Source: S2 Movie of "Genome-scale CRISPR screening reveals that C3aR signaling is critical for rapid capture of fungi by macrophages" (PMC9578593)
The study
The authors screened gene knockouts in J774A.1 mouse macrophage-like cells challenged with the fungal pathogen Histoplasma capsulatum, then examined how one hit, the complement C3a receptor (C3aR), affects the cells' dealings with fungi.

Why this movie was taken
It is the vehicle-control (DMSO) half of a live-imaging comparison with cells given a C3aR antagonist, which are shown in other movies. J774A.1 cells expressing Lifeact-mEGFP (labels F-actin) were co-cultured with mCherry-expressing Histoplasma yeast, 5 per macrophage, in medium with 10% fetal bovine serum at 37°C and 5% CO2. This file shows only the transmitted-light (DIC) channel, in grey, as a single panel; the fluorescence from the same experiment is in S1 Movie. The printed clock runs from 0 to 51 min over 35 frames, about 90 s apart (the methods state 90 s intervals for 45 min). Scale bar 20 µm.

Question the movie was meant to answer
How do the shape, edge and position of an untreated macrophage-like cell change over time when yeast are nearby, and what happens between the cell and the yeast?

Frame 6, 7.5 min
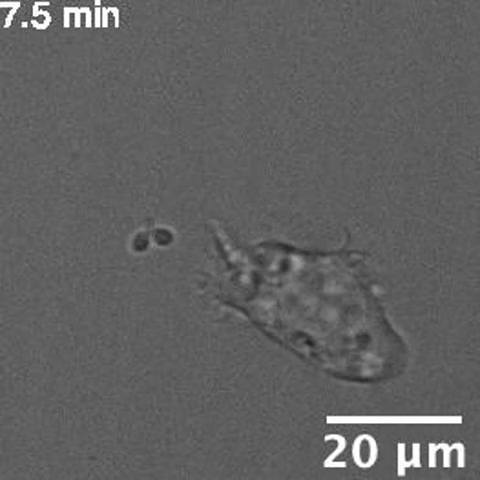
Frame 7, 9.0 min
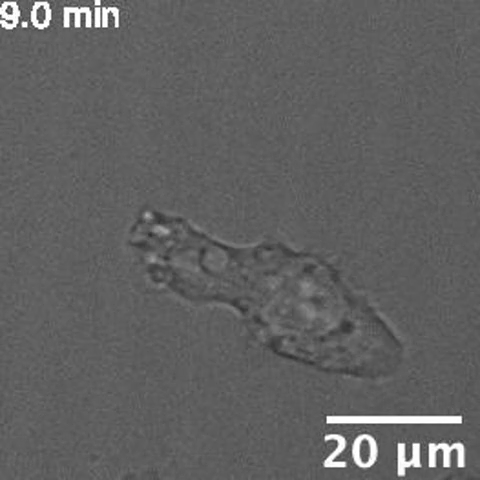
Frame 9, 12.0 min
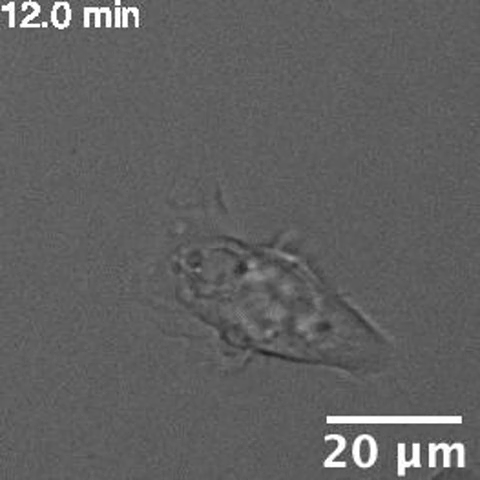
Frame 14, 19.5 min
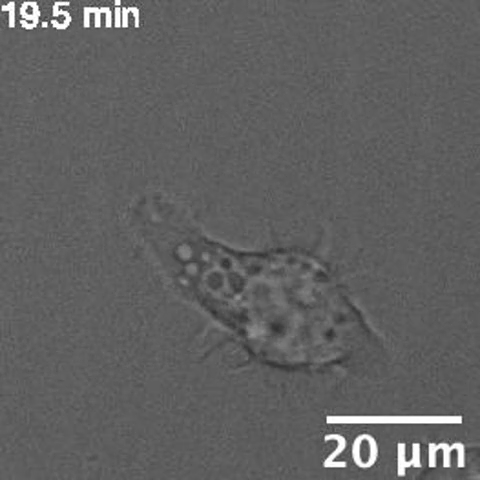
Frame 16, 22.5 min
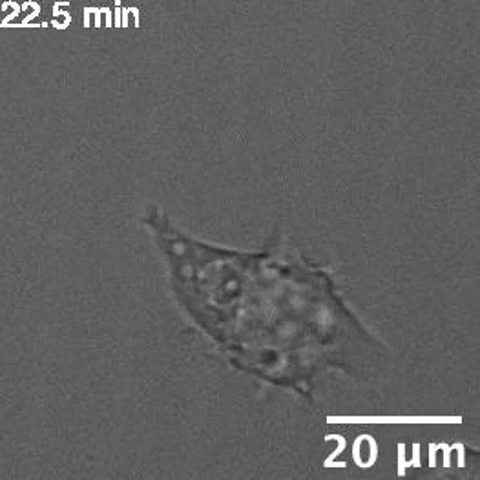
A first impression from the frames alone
The cell re-extends to nearly the same spot where it had already captured the yeast. Seen: the lobe tip reaches the yeast at 9.0 min and then withdraws with them. At 18.0-19.5 min a new narrow process reaches a point that I estimate lies within about 2-3 µm of the earlier tip, although no yeast is visible there by DIC. The notes record re-extension along the same axis; the return to the same end point is more specific. At 12.0 min faint fibres and a thin sheet still lay ahead of the thick margin, so inference offers three routes: a leftover adherent sheet or retraction fibres acting as a track, persistent polarity set by the anchored tail, or residue left at the capture site (fungal wall material or complement fragments). A return after the target has gone suggests memory of a place or an axis rather than pursuit of a present target.

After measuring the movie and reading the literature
Macrophage re-reaches toward the emptied capture site
After pulling in a yeast cluster, one macrophage (1 of 1 seen) sent a thin, ruffling arm back into roughly the area where it had caught the cluster; the arm missed by about 3-6 µm, wandered and left within minutes, and its cause could not be tested.

First, what cannot be shown: whether this macrophage came back because of where it had fed. That needs many captures compared with random directions, a view of the substrate and a z-stack. Here there is 1 event in 1 cell, and the other treated cell captures only at its movie's end.

What is seen: the cell reaches out, takes a yeast cluster, draws back, and minutes later pushes a narrow arm left again. DIC and its fluorescence channel S1 agree. At 9.0 min a broad actin-rich lobe covers the yeast at about (136,240). For three frames the area holds almost no actin and little texture (one weak +3.8 SD reading). Two ruffles appear at 16.5 min, and an arm stands on the upper side at 18.0-22.5 min. Its ring-shaped end is 4.9 µm from the yeast site at 18.0 min, then 2.9-5.7 µm, and it is gone by 24.0 min. It is 1.2 µm from the lobe's upper corner, which explains the first reader's 2-3 µm. A third to four fifths of it lies on ground the lobe had covered.

Against a track: the 12.0-min sheet is active actin at lower left; only 1-14% of the later arm lies in the 12.0-min footprint. Against a hidden yeast: the cluster is inside the cell and no distinct red object lies at the arm, in a single plane. Chemical residue is untested.

I infer, without a test, continued ruffling in a still-polarised cell. It ruffles on many sides, and ring-tipped ruffles appear elsewhere. Some tips recur where no yeast was captured (8 of 44), but two are tail edge, the rest cluster on the lower side beside the masked scale bar, so this only suggests that revisiting needs no capture.

Against my reading: the arm is the longest post-capture process; it left a flank at 150-156°, while the remaining front at 12.0-15.0 min lay at 174-178° and the capture direction was 161°; and one 16.5-min edge comes within 0.3 µm of the yeast site at the lower threshold. A sector bias toward the capture remains possible; return to a point is not supported.

The source paper shows this cell in Fig 6A but stops at 10.5 min, and its tracking ends at engulfment. The nearest opened paper describes memory of pseudopod position and polarity axis over seconds to minutes. What is left as new is one unexplained example.

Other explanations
1. Leftover sheet or retraction fibre as track (about 8%). Against: the 12.0-min sheet is Lifeact-positive at lower left, only 1-14% of later process area lies in the 12.0-min footprint, and it is gone by 13.5 min; return corridor has almost no actin or DIC texture at 12.0-15.0 min. For: +3.8 SD texture at 13.5 min; sub-resolution or actin-free residue not excluded.
2. Chemical or adhesive residue at the site (about 10%). For: paper's model puts C3a/C3b at the yeast surface; flank nearer the capture direction. Against: misses by 3-6 µm and leaves within about 6 min. Untested.
3. Pursuit of an unseen yeast (about 7%). Against: no distinct red object; cluster seen inside the cell. For: single plane; a blurred object enters the left field at 34.5 min and is a yeast in focus at 36.0 min, about 12 min after the process went.
4. Chance among ruffles, no polarity bias (about 15%). One event cannot separate it from the best account.
5. Artefact: two channels agree on the process, so not a source of it; the 19.5-min tip is blurred.

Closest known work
Nearest: PMC7877599 (opened, passages): amoeboid cells including neutrophils remember the last pseudopod position (about 20 s) and polarity axis (about 2 min). Same: new protrusions favour the previous front. Differs: times shorter than the 7.5-9 min between capture and return here, and no phagocytosed target.
PMC13117700 (opened, passages): macrophage extension on opsonised needles sets transient whole-cell polarity, with renewed extension along the first needle; there the target is still present.
PMC9282860 (opened, passages): epithelial cells keep polarised shape about 40 min after an EGF gradient is removed.
PMC8257581 (opened, passages): cells retrace deposited footprints on patterned surfaces; whole-cell tracks.
PMC6750930 (opened, passages): macrophages leave membrane particles where protrusions retract; guidance not seen in passages.
PMC3261183 (opened, passages): macrophage-line protrusions to CSF-1 often retract (43% in control cells).
PMC2668753, PMC7465517, PMC8355319 (search abstracts only): ordered pseudopods, pseudopod memory, macropinosome ruffles.
PMC9578593 (source, opened, passages): capture only.
Left as new: one example of an empty re-extension toward a finished capture, with no cause shown.

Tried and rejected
Auto-tip detection misses the capture lobe (opened as body), so lobe positions come from edge measurements. Threshold 25 breaks the body mask in some frames (NaN) and changes nearest-edge distances (16.5 min: 0.3 µm at 14, 5.2 µm at 25). The scale-bar mask may clip lower-side tips, so the 8 of 44 recurrence count is only suggestive. S3 recurrence (14 of 42) includes body-edge changes as the signal dims and is not used. Fixed-pattern drift test uninformative on stage motion. Leftover-track tested by DIC texture and Lifeact; the same measure found the lobe and returning process strongly and the 12.0-min sheet at +4.7 SD. Hidden yeast tested in red. No significance test against random direction: one event, not runnable.

